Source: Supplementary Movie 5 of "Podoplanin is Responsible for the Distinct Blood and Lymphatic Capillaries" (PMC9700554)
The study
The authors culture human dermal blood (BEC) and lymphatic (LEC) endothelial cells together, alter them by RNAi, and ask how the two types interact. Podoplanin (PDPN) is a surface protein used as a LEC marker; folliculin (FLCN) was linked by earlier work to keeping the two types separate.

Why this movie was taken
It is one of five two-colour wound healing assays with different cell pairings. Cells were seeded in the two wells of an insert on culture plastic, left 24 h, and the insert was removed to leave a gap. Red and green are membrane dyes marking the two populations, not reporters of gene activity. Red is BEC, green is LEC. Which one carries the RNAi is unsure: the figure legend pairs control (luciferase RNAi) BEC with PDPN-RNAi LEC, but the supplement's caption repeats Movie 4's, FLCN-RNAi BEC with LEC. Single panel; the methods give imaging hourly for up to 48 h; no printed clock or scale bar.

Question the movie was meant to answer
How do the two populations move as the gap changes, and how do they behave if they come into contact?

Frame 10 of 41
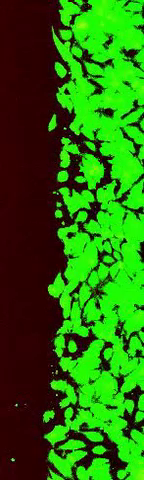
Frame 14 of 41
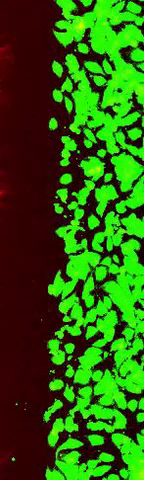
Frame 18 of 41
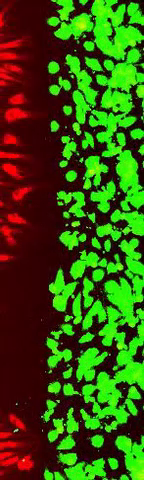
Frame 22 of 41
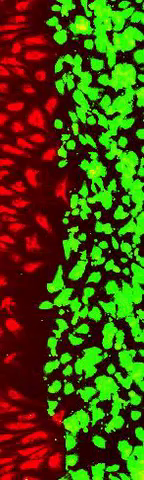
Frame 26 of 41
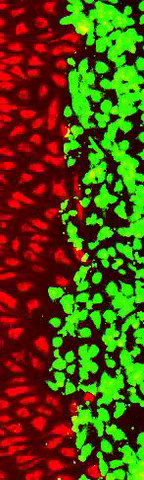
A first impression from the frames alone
Two LEC clusters with signal in both channels before BEC arrival stay almost fixed while the border sweeps past, and become anchors. Seen: both clusters show mixed signal by about frames 9-13, well before any BEC is near. They appear at nearly the same places through frame 41, while neighbouring LECs are displaced by up to several cell widths and BECs fill in around them. The top one ends as the outermost pillar of the LEC edge. The notes mention the top anchor and the early mixed signal separately, but do not link them or include the second cluster. Inference: these may be piled-up, strongly adherent, senescent or dying LECs. If so, part of the ragged border is set by LEC state before contact rather than by recognition between cell types. Early mixed signal in very bright cells is probably crosstalk, so the immobility is the unusual part.

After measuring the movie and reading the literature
Some LEC clumps stay put before BECs arrive
In one movie, two of two bright lymphatic cell clumps with faint red signal stayed in place while many neighbours shifted and blood vessel cells surrounded them, but at least two non-red clumps there, and a cell in the lymphatic-only control, also stayed put, so the red mark is not what makes them special, and whether they shape the border is untested.

First, what could not be tested: no stain, section or unclipped green exists for this movie, so cause is unknown, and nothing here shows that the clumps control the border.

What is seen is narrower. Two clumps just inside the LEC margin carry signal in both channels before any BEC is near. They are the strongest red peaks in the field for frames 9-26 (186 and 147, best other LEC peak about 101), raised by frames 5-7. Both (2 of 2) keep their centres within about 3 px from frame 5 to 25, while linked LECs near the margin shift a median of 6-11 px in eight frames. Both sites remain green to the end and kymographs show unbroken columns. BECs reach them at about frames 27 and 32 and pass round; after that, identity rests on green alone.

Several results narrow the claim. The peak linker lost the second cluster. Linking was incomplete (22-51 of 81-86 cells), and 6-16% of linked LECs were equally still, so slow cells are a common minority. Of all red peaks kept, 6 of 17 and 6 of 26 moved 2.5 px or less, while the third early red LEC moved 8-9 px. Two of two plotted non-red islands are just as fixed. At frame 41 the top clump lies near the 10th percentile of the LEC edge and the second at the 25th; the furthest outpost, near y=316, matches no flagged static site. Thus 'anchor' fits the top clump locally and the second only weakly.

Elsewhere, one large LEC in the LEC:LEC movie stays fixed in frames 17-41, so BECs are not required. No static two-channel clump was found in the other four movies by eye, and yellow spots in Movie 1 move. In Movie 4 brighter cells moved less (Spearman -0.46 and -0.44), but crowding may explain it and the mask test found no fixed row.

My reading is that LEC motility is uneven before contact and slow clumps are left behind. Red is probably bleed-through or autofluorescence; dye uptake, trapped doublets and senescence stay open.

Fig. 5e shows the clumps as yellow patches, but the passages I read do not discuss them. The authors' later model gives every cell the same chance of moving. Slow LECs could therefore affect affinity readings; by how much is unmeasured. In my pixel overlap these sites fall from 30% to 11% of two-channel pixels (frames 13 to 41), so most late mixing lies elsewhere.

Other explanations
1) Senescent or dying LECs (about 15-20% as main cause): fits rising two-channel signal and immobility; no marker, clumps persist to frame 41, supplement reports over 90% viability. 2) Red-dyed BEC contaminants or double-labelled doublets in the LEC well (about 10%): fits red from frame 5; green saturation and gradual rise argue against, not decisively. 3) Different cells successively at the same sites (under 10% for frames 5-25, where a compact red spot persists; perhaps 20% for frames 31-41, where only green persistence is left). 4) Dirt, hot pixel or drift (under 5%): cell outlines and sub-peaks change and neighbours move. 5) Immobility started by BEC recognition: excluded for these two by timing. PDPN loss is not necessary in the one Movie 2 cell, but could still raise how often clumps are slow here; not counted. Which cells carry the RNAi in this movie is itself disputed between Fig. 5e and the supplement caption.

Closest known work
Nearest, opened and part read: PMC10258918, the same group's 2023 reanalysis of these assays. Same: border roughness for BEC:LEC and BEC:PDPN-knockdown LEC read as differential affinity (about 1.05 and 1.15). Different: its simulation gives all cells the same move probability (0.95) and the parts read do not mention immobile cells. PMC9276766 (passages read): density gradients move borders between colliding monolayers; collective, not pinned clumps. Abstracts only: PMC8918985 (follower-cell adhesion differences in keratocyte sheets), PMC6517399 (senescent endothelium heals slowly). Left as new: only the described instance, static LEC clumps present before contact in this data set, and the caution it suggests for affinity readings. Eight short keyword searches found no paper on static endothelial clumps as border anchors.

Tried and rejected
Red as a marker of immobility: rejected as a rule (2 non-red islands fixed; third red LEC moved). Second cluster by peak linking: track lost. Red centroids after frames 26-31: BEC overlap. The 20-22 px track of the third red object: rejected beyond frame 19 as it jumps to BECs. LEC brightness in this movie: green is clipped, so brightness against displacement could not be tested. Fixed bright row in Movie 4: not supported by mask retention. 'Outermost pillar': false for the field. Static-island count of 34: not used as a rate, no chance control.

